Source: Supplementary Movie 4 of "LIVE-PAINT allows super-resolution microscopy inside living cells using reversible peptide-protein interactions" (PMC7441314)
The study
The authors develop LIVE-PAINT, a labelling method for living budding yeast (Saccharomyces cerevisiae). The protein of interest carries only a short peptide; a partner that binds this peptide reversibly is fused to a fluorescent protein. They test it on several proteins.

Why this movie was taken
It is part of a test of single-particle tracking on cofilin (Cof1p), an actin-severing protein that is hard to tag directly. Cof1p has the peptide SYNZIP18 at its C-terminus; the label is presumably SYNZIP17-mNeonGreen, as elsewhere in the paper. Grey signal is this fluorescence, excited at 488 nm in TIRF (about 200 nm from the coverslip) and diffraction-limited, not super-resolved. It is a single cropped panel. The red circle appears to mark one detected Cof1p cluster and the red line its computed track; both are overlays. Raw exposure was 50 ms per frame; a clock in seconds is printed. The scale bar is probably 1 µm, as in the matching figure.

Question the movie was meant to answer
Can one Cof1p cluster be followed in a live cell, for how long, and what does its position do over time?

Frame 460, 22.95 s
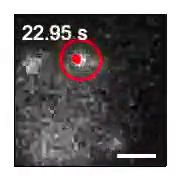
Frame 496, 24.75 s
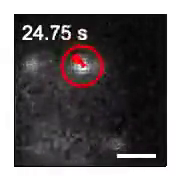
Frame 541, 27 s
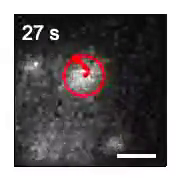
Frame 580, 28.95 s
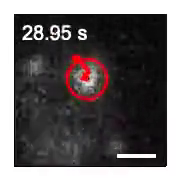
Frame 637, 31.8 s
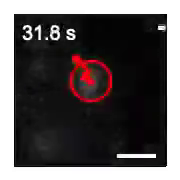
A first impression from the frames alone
A cofilin cluster alternates between long holds and short runs, travelling about 1.8 µm along the cortex. Seen: the cluster is held within about 0.2 µm for over 20 s and runs near 25 to 26 s. It slows to rest about 0.7 µm away, creeps, runs again from 56.55 to 58.65 s, and is caught about 1.8 µm from its origin. Established: a typical yeast actin patch stays nearly still, moves inward and disappears. Inference: repeated release and recapture along the cortex does not fit one endocytic event. It could reflect a cofilin-bound structure handed between cortical or actin contacts, or successive patches joined into one track. The glow passing through intermediate positions at 57.3 s favours real motion for the second run.

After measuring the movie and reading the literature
One cofilin spot waits, then moves in bursts
In one yeast cell, one glowing spot of the actin-cutting protein cofilin sat still for about 22 seconds and then travelled about 1.8 micrometres in two bursts joined by slow, uneven drifting, farther than any of the other 61 long-lived spots in the same field.

What is missing comes first. There is one colour, no actin or cable drug, no cell-edge marker and one event, so the structure's identity, what moves it, and travel 'along the cortex' are untested.

The movement itself is real. In 458 measured frames, the cofilin spot stays within 0.04 µm (SD per axis) for 22 s, leaves at about 22.7 s at 0.10 µm/s, slows, slips sideways, rests for 5 s, creeps, then moves at 0.27 µm/s from 56.4 to 58.8 s and stops 1.76 µm from its start. The reader's first run starts earlier than stated and is not sharp, and the middle is not a clean hold. A uniform random walk does not give such uneven, persistent steps. The net distance (p=0.002) is unremarkable once this is one track chosen from 62, and the hold length is not exceptional (p=0.06).

Movie 3 is the parent field, offset by 12.8 s. There the spot forms one continuous band, and its starting place falls to background afterwards, which argues against separate patches joined together. In run 1, 3 of 3 neighbours stayed within 0.65 px. Run 2 is less secure: two sparsely detected neighbours stayed put, but a bud spot moved the same way and the cell-body registration shifted by up to 1.75 px, against 6-7 px for the run. Run 2 also contains two abrupt 0.25 µm steps.

The spot brightens about 2 s before run 1, but background also rises, neighbours were not measured, and it dims before run 2. A second structure merging with the first is therefore a serious rival, helped by weak evidence that the moving spot is wider.

In this field, 62 tracks last at least 20 s, 2 travel 1 µm and 1 travels 1.5 µm. This is a selected extreme; the full pattern has no independent repeat.

The paper shows this spot in Fig. 6c and its MSD in 6d, summarising it as diffusion, D=0.0065 µm2/s. The timing of holds and runs is not analysed in what I read.

I favour a persistent actin structure moving intermittently (55%). Weakened cofilin is known to prolong patches, and coated vesicles held on cables in pan1-18TA mutants travel >3 µm over >30 s. Cable flow alone fits poorly, since the spot appears to move toward the bud side. Recapture and handing over are inference. Decisive tests: Abp1 and Abp140 in a second colour, untagged cofilin for patch lifetime, and actin or formin inhibition.

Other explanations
1. Second structure assembled on or merged with the dim spot before run 1: about 28%. For: brightening about 2 s before motion; fitted widths rise from 1.4/1.6 px in hold 1 to 1.6/1.9 and 2.2/1.8 px in the runs. Against: width was still 1.7/1.5 px while bright before departure; nothing stays at the origin. The width fits are weak (3 of 9 gave negative background), so this is a hint only.
2. Separate patches joined by the tracker: about 7%. For: linking allows 3 px per frame and a 3-frame gap; run 2 has abrupt steps. Against: continuous kymograph band.
3. Cell movement: about 4%. For: bud spot moved alongside run 2, registration shift up to 1.75 px, sparse neighbours in run 2. Against: run 2 is 6-7 px; 3 of 3 neighbours still in run 1.
4. Diffusion, the paper's label: about 6%. Uniform diffusion does not match step heterogeneity and persistence, but net travel is unremarkable after selection, and diffusion that switches between states was not tested.
For brightness only: change of depth in TIRF or focus, untested; background rose at the same time.

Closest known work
Nearest, opened (passages): PMC4775215. Wild-type vesicles ride cables 4.6 s and 0.4 µm, early endosomes move 0.125 µm/s with actin dependence, pan1-18TA coats stay on cables >30 s and move >3 µm. Same: speed, scale, persistence in the mutant. Differs: coat/endosome markers rather than cofilin. Left as new: only one single-track record of a cofilin-labelled spot alternating confinement and motion for 68 s.
PMC8628263, opened (passages): vesicles internalise along cables and move at cable velocity and direction. Differs: direction here appears opposite.
PMC5014199, opened (passages): patch lifetimes, cof1-22 prolongation, Cof1-mRFP persisting as vesicles internalise. Differs: no hold/run tracks in the passages read.
PMC10683072, opened (keyword passages): LIVE-PAINT follow-up; passages returned show no Cof1 tracking.
Not obtainable: Huckaba 2004 and Okreglak & Drubin 2007 at the ids I tried, likely the closest for moving actin patches. Waddle 1996 and Doyle & Botstein 1996 on motile cortical patches are recalled only.

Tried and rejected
Equal-clock comparison of movies 3 and 4 failed until the 12.8 s offset was found. Width fits are unreliable and used only as a hint against my reading. Movie 4 brightness not used because its display changes between frames. Ring-fit dips at 38 s and 66-67 s are fitting failures. The brightening as a trigger of release is demoted: it precedes 1 of 2 runs and has no neighbour control. The hold may have begun before movie 4 (intermittent detections at the origin from about 4 s of movie 3), and a spot about 0.3 µm back after 82 s may or may not be the same object.

